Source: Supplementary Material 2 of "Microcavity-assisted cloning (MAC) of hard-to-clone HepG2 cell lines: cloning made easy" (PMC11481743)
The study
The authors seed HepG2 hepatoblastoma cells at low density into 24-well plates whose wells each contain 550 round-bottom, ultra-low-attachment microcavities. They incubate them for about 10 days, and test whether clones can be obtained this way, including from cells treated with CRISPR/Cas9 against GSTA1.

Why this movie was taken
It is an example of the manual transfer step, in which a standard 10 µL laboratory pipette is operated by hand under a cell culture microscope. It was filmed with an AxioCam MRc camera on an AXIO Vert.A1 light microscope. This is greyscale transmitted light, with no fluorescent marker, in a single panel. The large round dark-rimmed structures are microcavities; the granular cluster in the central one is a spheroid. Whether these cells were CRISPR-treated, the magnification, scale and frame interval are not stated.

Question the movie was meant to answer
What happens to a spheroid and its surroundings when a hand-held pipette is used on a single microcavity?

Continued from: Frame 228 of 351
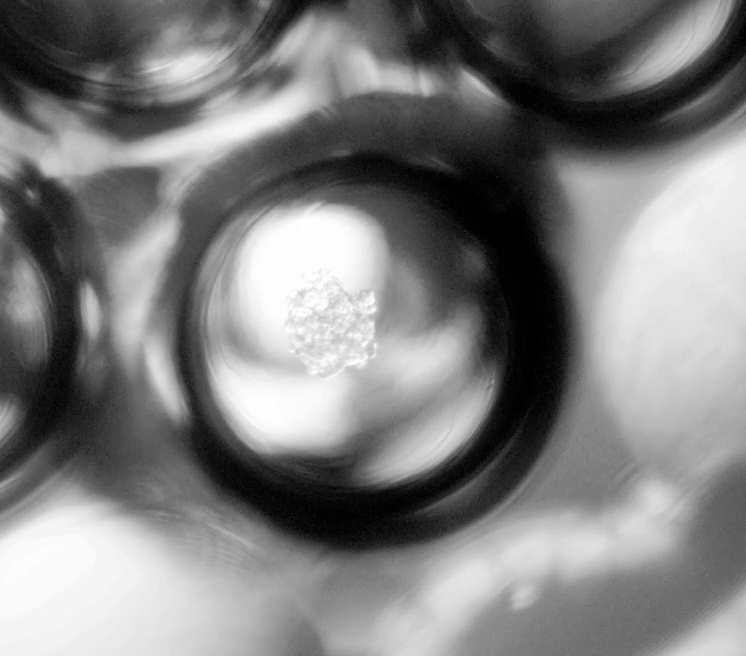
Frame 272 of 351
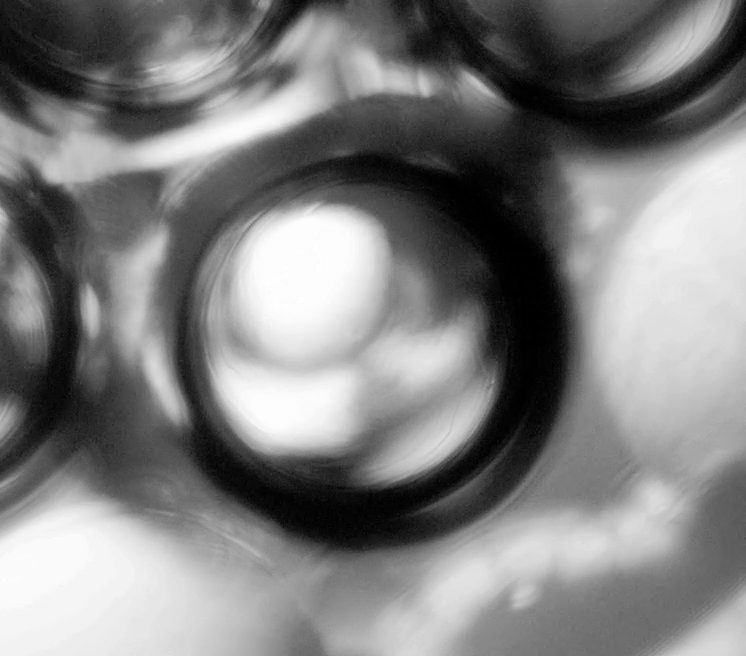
The spheroid leaves the cavity floor, almost certainly lifted by strong flow, which confirms that its hold on the ultra-low-attachment surface was weak. Its drift first speeds up in the same direction as before until about frame 250, when it lies roughly two-thirds of its own width from its resting place and has turned by about 45 degrees in all. It then stops abruptly and creeps back. Two lurches toward the notch side follow, at frames 261–262 and 267–268, with a near-pause between them and the cells smeared by speed during each. At frame 269 it is a blur at the edge of the bright area, and by 270 no cells are recognisable. The wall and neighbouring cavities stay in place, so the cells moved, not the plate. The reversal corrects my idea of a steady push: the stop-and-go motion probably follows flow made by a hand adjusting the tip or working the plunger.

The cells still travel together when last sharp, at frame 268; the ragged far edge is probably glare or tilting out of focus, so shedding cannot be excluded. In the last two frames a patchy, blurred brightness appears over the ridge beside the cavity while everything else holds still. It may be the lifted cluster bending light from above the focal plane, though a ripple or bubble could look similar. No cells or fragments are recognisable on the floor, which favours cell-cell bonds outlasting surface adhesion. Entry into the tip is not visible, so intactness and viability remain unproven.

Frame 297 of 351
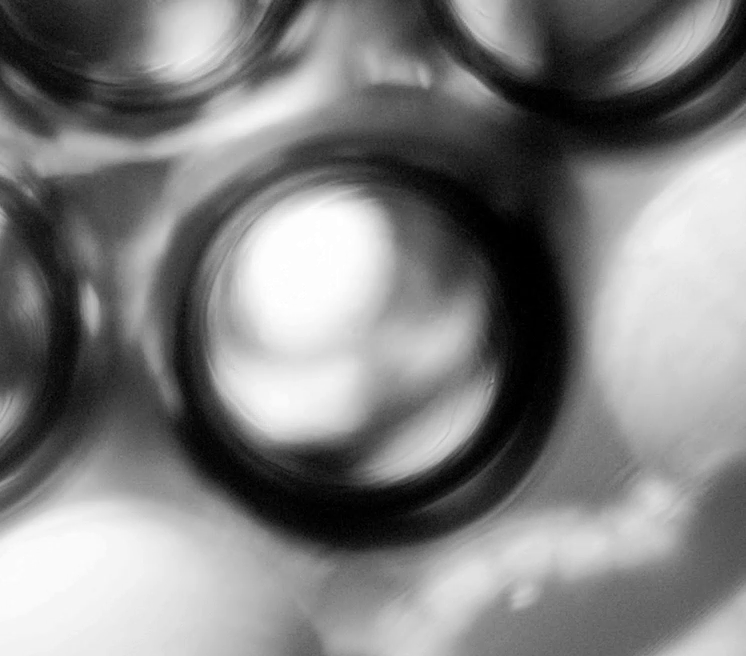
The spheroid does not settle back, but blurred light patches move about for several frames before the scene goes quiet, suggesting that the cluster was first held above the focal plane and then carried off. The patchy brightness over the ridge beside the cavity grows until frame 274, reaching about the spheroid's width with several separate spots, then nearly vanishes in one frame. An irregular bright bulge next appears inside the cavity, on the flank of the glare, and stays fixed at 278–280. It goes as two glints appear at 281–282 on the ridges beyond the old notch side, and these are gone by 283. The walls and most of the lighting hold still meanwhile, so one small moving body fits better than a shift of the whole pipette. That body is probably the cluster bending light as it is moved by the flow, but no cell outlines are resolved, and a bubble or a ripple on the liquid surface could also do this.

A compact cluster denser than medium would be expected to sink back along the curved floor, usually within seconds, yet no lobed cluster or fragment is recognisable there, although the frame interval is unknown and the saturated area could hide a few pale cells. From 283 the light barely changes, as if the operator were holding still after aspiration. At the end, the bright disc blurs and lighting shifts in adjacent cavities too, so the tip is probably starting to move or withdraw. Neither it nor its contents can be seen, so the colony's survival remains untested.

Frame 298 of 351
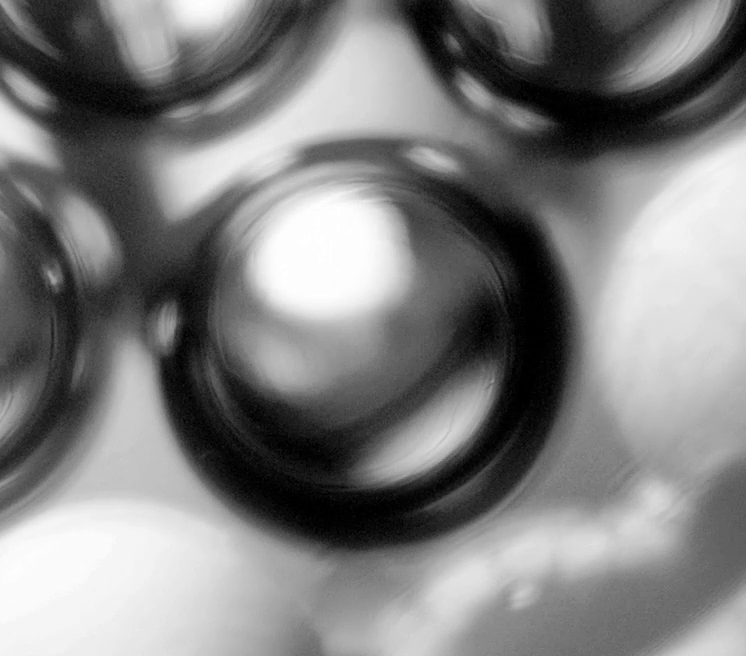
The cavity still holds no recognisable spheroid, and an abrupt change of light now exposes part of the floor that glare had been hiding. The lower bright area collapses within one frame, and the floor beneath it shows no lobed cluster, granular fragment or rounded single cell. That modestly strengthens the case that the cells left together, their bonds to each other outlasting their grip on the ultra-low-attachment surface. The soft pale patch left there has no cell outlines and is probably refracted light. The large bright disc remains saturated, so a few cells could still be hidden beneath it.

Shade over the ridges and several neighbouring cavities rearranges at once while the walls stay put, so the plate did not move. The pipette is probably withdrawing, perhaps breaking contact with the medium and letting its surface relax. No cluster has been dropped back into view, but its capture and viability remain unseen.

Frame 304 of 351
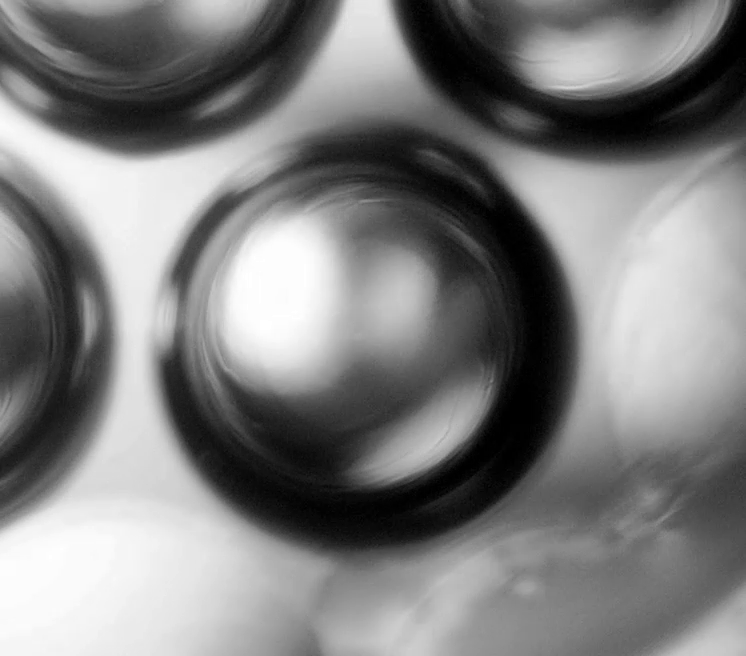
The cavity stays empty as the pipette apparently withdraws, which strengthens the case that the spheroid was taken up rather than released. The dark wedge between the cavities on the old notch side shifts, then vanishes within a frame, and those ridges become evenly lit, as expected if the shaft leaves the light path. A dropped cluster would probably sink back to the low centre of the well, but none has appeared there, although the delay may be short.

Glare first spreads over the floor, then narrows as new shading arrives from the opposite side. This exposes part of the floor previously hidden, with no lobed cluster or group of rounded cells on it. A tiny speck comes into view at frame 301 near the middle of the floor, within the area the spheroid first covered, and keeps its place as the light changes, only losing contrast. It looks more like debris or a surface mark at the low point than a cell, but a fragment cannot be excluded. The new pale spot lacks cell outlines and is probably refracted light.

Neighbouring walls remain in place, and no stray cluster is visible there. Intact capture and viability remain unseen.

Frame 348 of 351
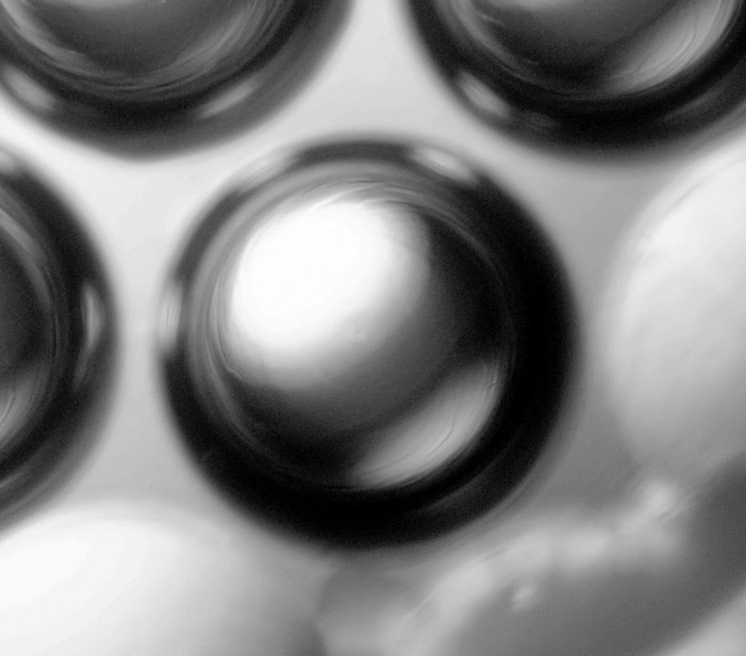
The cavity stays empty once the disturbance ends, which is the strongest evidence yet that the spheroid was carried away rather than briefly suspended. Shading and glare shift for about five more frames, with one small step at 312, and then the light holds almost perfectly still, unlike the wavering seen with a hand-held tool, so the pipette has probably left. With flow presumably subsiding, a released cluster should sink to the well's low centre, but no lobed colony or scattered cells appear there.

The tiny speck near the centre stays fixed throughout. It lacks a cell-like outline and looks much smaller than the spheroid's cells, so a surface mark or stuck debris is likelier than a living remnant. Glare still hides part of the floor.

Neighbouring walls are undisturbed, with no stray cluster in view. The cells' bonds to each other therefore probably outlasted their weak surface hold, but intact delivery, survival and clonality need evidence beyond this film.

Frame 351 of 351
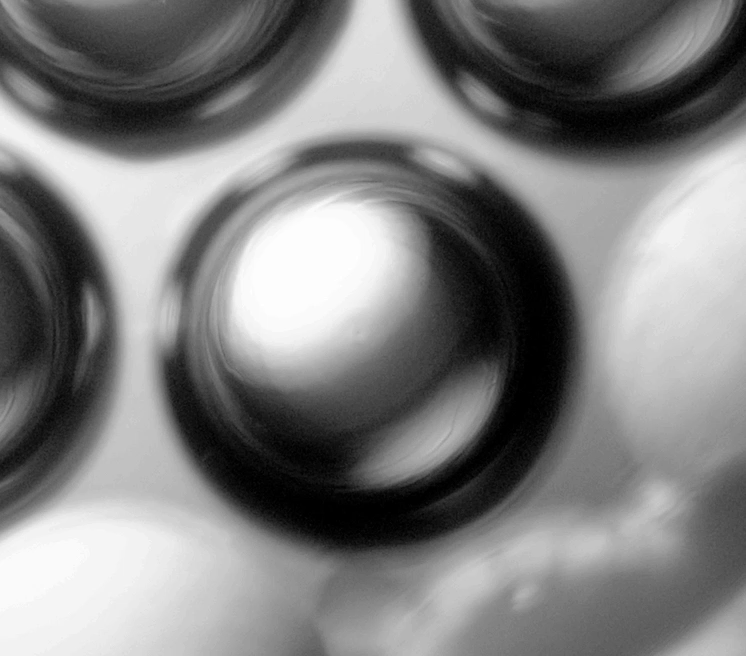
The cavity does not visibly change as the film ends: no spheroid settles back, no cells drift across the visible floor, and the central speck stays fixed, as a surface mark or stuck debris would. Steady light alone would not show that the pipette has left, but the lighting also closely matches the start of the film, before anything shaded the cells, which supports it.

Taken together, the film shows a cluster that first drifted and turned as one body, then reversed, lurched toward the notch side and left the cavity floor without a recognisable remnant, while the neighbouring walls stayed in place. Blurred bright patches that followed may have been the cluster out of focus. That fits HepG2 cells holding one another, probably through cadherin junctions and matrix, more strongly than they held the ultra-low-attachment floor, so suction could remove them together without enzymes. Glare could still hide a few cells, and neighbouring cavities are only partly visible. Uptake into the tip, survival, regrowth and origin from one cell must be tested after transfer.

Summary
HepG2 cells on an ultra-low-attachment surface have little to grip, so they hold one another, probably through cadherin junctions and matrix, and gravity keeps the cluster at the low point of its curved cavity. Times are frame numbers because the interval is not stated. From frame 1 to 184 the spheroid kept its two lobes, notch and position. Its cells repeatedly looked flat or ridged (as in frames 94 and 159), but recovered with the light, so this was optical rather than blebbing or compaction. Between 184 and 250 it drifted, ever faster, about two-thirds of its own width and turned about 45 degrees as one body, showing that it was not firmly anchored. It then crept back, lurched twice toward the notch side (261–262 and 267–268) and was lost from view at 269–270, probably drawn up by suction. From 271 to 282 blurred bright patches appeared over the ridge beside the cavity, inside the cavity and beyond the notch side; they may be the cluster out of focus, but a bubble or ripple is possible. It did not settle back. By frame 351 the lighting closely matches frame 1, which supports the pipette having left; neighbouring walls are in place and only a tiny fixed speck remains visible in the cavity.

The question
Partly answered. The spheroid was removed from its microcavity while the plate and the visible neighbouring walls stayed in place. Frames 1 and 351 make the clearest comparison, because similar lighting shows the cluster present and then absent; frames 250 to 270 contain its reversal and loss. Cells moved together while visible, last sharply at 268, and no obvious remnant was left, so removal in one piece is likely. Uptake itself is never seen: the tip is not clearly resolved, the later bright patches show no cell outlines, and glare could hide a few cells. Neighbouring cavities are cropped, so undisturbed contents cannot be confirmed. Delivery, survival, regrowth and clonality are not shown.

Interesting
First, the spheroid has two unequal lobes separated by a notch. This could reflect uneven growth, incomplete compaction or fusion of two founders' progeny, which would matter for clonality. The shape is clear; its cause is a guess. Daily imaging from seeding, or mixing two fluorescently labelled lines, would distinguish these.

Second, individual cells still bulge at the surface, suggesting a loosely compacted aggregate. In another study, HepG2 spheroids were loosely packed at day 3, smooth and tightly joined at day 6, and had disintegrating, blebbing surfaces from day 12 (PMC6425026), so both immaturity and ageing are possible, although a colony grown from few cells may keep a different timetable. I am fairly sure of the texture, but not of its cause. E-cadherin, F-actin and death markers over time, with ROCK inhibition, would test this.

Third, the cluster kept its lobes and notch while drifting and turning, and stayed together through abrupt lurches, so it behaved like a cohesive solid while in view. I am moderately confident, since changing light and glare obscure its margin. Calibrated flow with and without calcium chelation, scoring detachment, deformation and shed cells, would compare surface adhesion with cohesion.

